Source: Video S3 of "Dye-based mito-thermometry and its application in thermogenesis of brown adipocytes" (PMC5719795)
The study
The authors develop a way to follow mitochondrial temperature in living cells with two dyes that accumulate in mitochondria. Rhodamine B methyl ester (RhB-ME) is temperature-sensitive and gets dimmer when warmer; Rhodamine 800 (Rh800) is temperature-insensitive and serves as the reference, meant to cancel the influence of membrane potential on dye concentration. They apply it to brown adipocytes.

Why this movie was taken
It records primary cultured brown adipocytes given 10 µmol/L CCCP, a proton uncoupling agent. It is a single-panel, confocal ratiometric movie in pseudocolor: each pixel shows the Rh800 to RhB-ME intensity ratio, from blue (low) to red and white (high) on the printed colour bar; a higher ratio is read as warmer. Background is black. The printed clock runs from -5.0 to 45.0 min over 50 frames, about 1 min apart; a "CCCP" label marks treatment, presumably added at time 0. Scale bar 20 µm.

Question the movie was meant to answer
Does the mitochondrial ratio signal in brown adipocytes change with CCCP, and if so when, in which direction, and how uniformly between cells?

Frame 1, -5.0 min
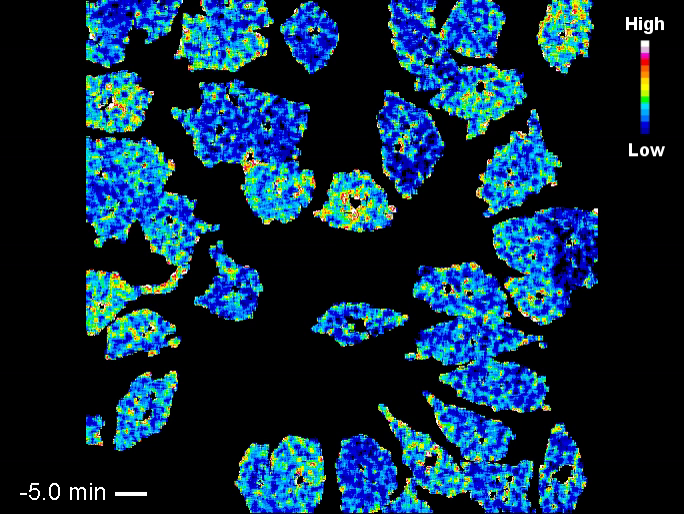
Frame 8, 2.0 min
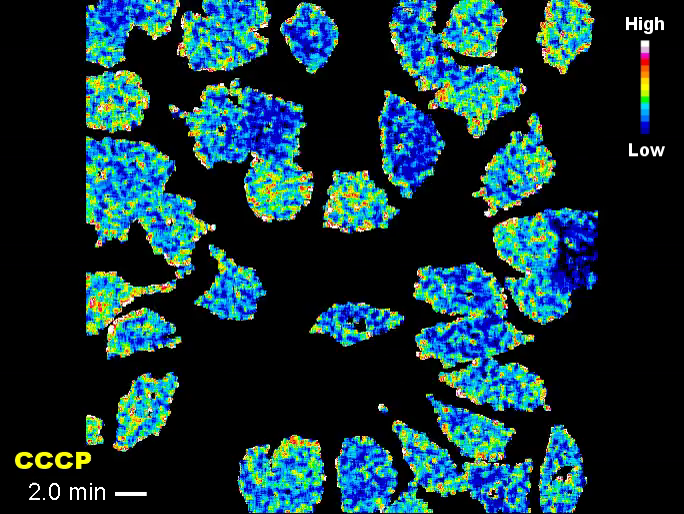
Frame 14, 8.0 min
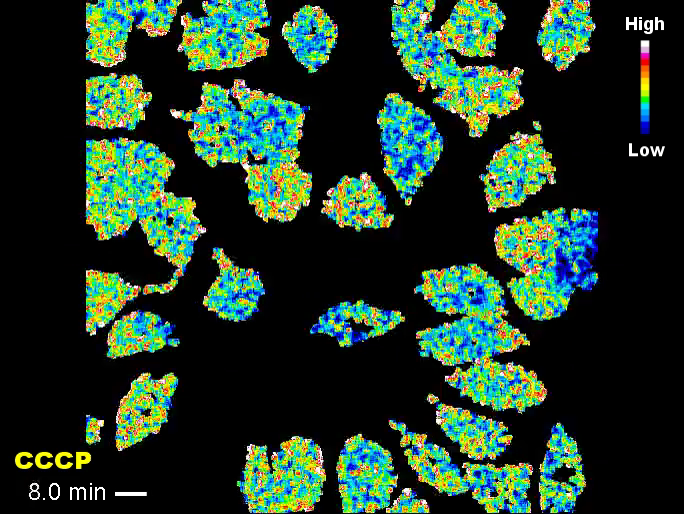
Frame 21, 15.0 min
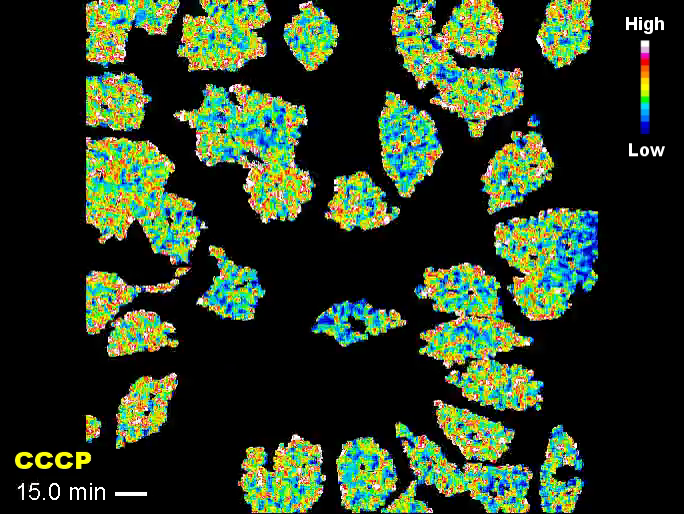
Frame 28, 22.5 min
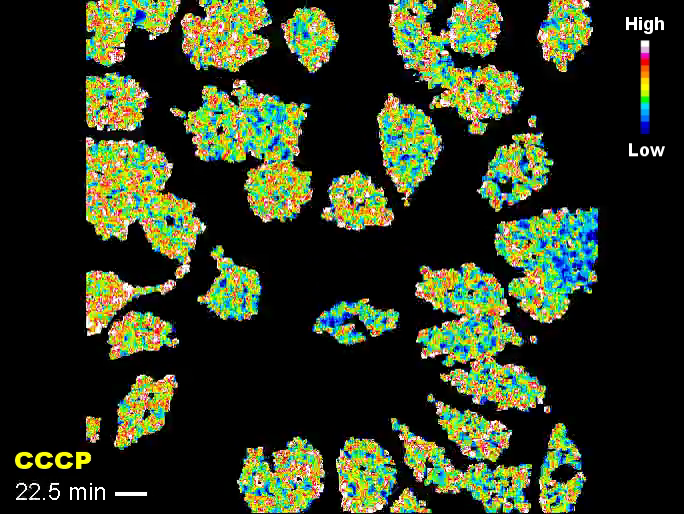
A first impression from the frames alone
Gaps inside cells fill within 1-2 min of CCCP, then partly reopen: a fast phase separate from the slow ratio climb. Seen: gaps open before treatment are mostly filled by 2 min in widely separated cells, and some later reopen. The ratio continues to climb for tens of minutes. Known: protonophores release cationic rhodamines from depolarised mitochondria into cytosol and nucleus. Inference: the fill-in could be an internal time stamp of depolarisation and the reopening later loss of dye from the cell. If so, depolarisation is fast and the slow climb needs another cause. A focus shift when the drug was added could also fill gaps in all cells at once.

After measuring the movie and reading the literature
Cell gaps fill within a minute of CCCP
Within a minute of adding an uncoupler, most small dark gaps in one field of brown fat cells filled in before the colour reading rose, perhaps because dye left the mitochondria, but no raw dye images or solvent-only movie exist to prove the cause.

What cannot be tested comes first. There are no raw CCCP channels, no vehicle movie and no focus record, so the cause of the filling is inferred. The filling itself is measured, in one field.

Before CCCP, brown adipocytes show small dark gaps. At 1 min 32 of 38 are more than half filled, and 12 of 18 gapped regions have lost over half their gap area; 14 of 18 have at 2 min. Held-out frames rule out selection: occupancy goes from 0.19 to 0.70. The ratio lags by a frame: 2 of 18 regions exceed 1.05 of baseline at 1 min, within pre-drug scatter, then 10 at 2 min and 16 at 3 min. Of the 12 regions that filled first, 11 had no ratio rise yet. Single regions are noisy, and the published mean rises within the first minute, so the lead may not be general. Later, gap area more than doubles in 13 of 18 regions, but only 4 of 34 filled gaps mostly reopen.

A gap is a place below a signal-to-noise cut of 1.5, or in the bluest cells perhaps a very low ratio; 17 of 19 gaps with higher-ratio rims still filled. Outlines receded as interiors filled, against a looser threshold.

The NE movie is the only comparison. Its gaps fill more slowly: 10 of 31 at 1 min, 1 of 10 regions down by half, none reopening later. Yet all 10 regions fell a little, including non-responders. Handling, focus or continuing dye uptake may contribute. Raw NE channels show gap signal rising in both dyes in 23 of 31 gaps, but most were already rising before NE. They show what filling means, not why it happens.

Release of dye from depolarised mitochondria remains the best reading, at about 60%. FCCP does this to TMRM within two minutes in neurons. The reader's further step, that the slow climb needs another cause, does not follow. In NE responders the ratio rises while both dyes are lost, so slow unequal loss would also serve.

The paper prints this field before and after CCCP, with fewer gaps after, but gives no time course or comment. The group's later paper reports CCCP depolarisation and a diffusion bias for TMRM, not RhB-ME. What is new is small: the order of filling and ratio rise in one field. Its use is as a caution about reading the first minutes as heat.

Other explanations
Focus change or disturbance from adding solution, about 25%. For: gap area also fell in 10 of 10 NE regions at 1 min, to 62% of baseline by 2-4 min, and in non-responders. CCCP and NE are single fields, so a larger focus jump in the CCCP one cannot be excluded. Against: only 1 of 10 NE regions fell by half at 1 min, against 12 of 18; lateral shift is at most 0.3 px; 4 of 38 gaps did not fill.
Display and mask effects, about 10%. For: some gaps may be bottom-of-bar ratio. Against: 17 of 19 gaps with higher-ratio rims filled at 1 min, with the ratio at or below 1.05 in 11 of the 12 regions that had filled by half. A looser threshold would widen outlines and add specks; both fell. Release from the three-sigma outlier cut needs a wider spread; SD went 0.383 to 0.354.
Real warming as the cause of filling, under 5%: RhB-ME dims when warmer, so warming cannot lift dim pixels over a signal cut. Warming alongside dye release is not excluded.

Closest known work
Nearest: PMC3587568, opened by passages. 1 µM FCCP lowers mitochondrial TMRM while adjacent cytosolic signal rises, diffuse at two minutes; the dye also permeates the nucleus. Same: uncoupler-driven release of a rhodamine. Different: neurons, one dye, raw intensities. Left as new: only that gaps in a two-dye brown-adipocyte ratio map fill about one frame before the ratio rises, in one field.
PMC9449420, opened by passages, same group: CCCP depolarises brown adipocytes homogeneously by Rh800; faster TMRM diffusion on depolarisation biases the TMRM ratio, while RhB-ME is called comparable to Rh800. Gap filling is not in those passages.
PMC5680398, opened by passages, same group: NE gives depolarised and hyperpolarised cells; ratio correlates negatively with potential.
PMC5635136, opened by passages: polymer thermometer in brown adipocytes with FCCP.
PMC10627182, opened by passages: FCCP depolarisation by TMRM and MitoView 633.
PMC9460511, opened by passages: nothing on dye release in them.
PMC3983686 and PMC6659641: search openings only.

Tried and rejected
Results against my reading:
- Gap area fell at 1 min in 10 of 10 NE regions too, though by half in only 1, and in non-responders, so filling is not a specific depolarisation clock.
- Early filling does not predict ratio gain across regions: r=-0.29 at frames 8-12, -0.06 late.
- Raw gap signal was already rising before NE in 23 of 31 (RhB-ME) and 28 of 31 (Rh800) gaps, and fine contrast fell 0.362 to 0.297 before NE.
- Dark/bright contrast also drifted up in some NE non-responders (N2 0.14 to 0.37, N1 0.18 to 0.30), and responder R7 barely changed (0.09 to 0.19) while losing dye. Cells were picked by eye.
- Same-site reopening is weak: 4 of 34 filled gaps mostly open late.
- At 0 min, 3 of 18 regions had already fallen by half and 6 of 18 exceeded 1.05 in ratio, so the order is noisy in single regions.
- Published mean ratio rises within the first minute (Fig 4B), while this field is flat at 1 min; the lead may not hold in other replicates.
- Newly filled pixels read a higher ratio than their rims (1.01 vs 0.71): dye partition or low-signal bias, not used.

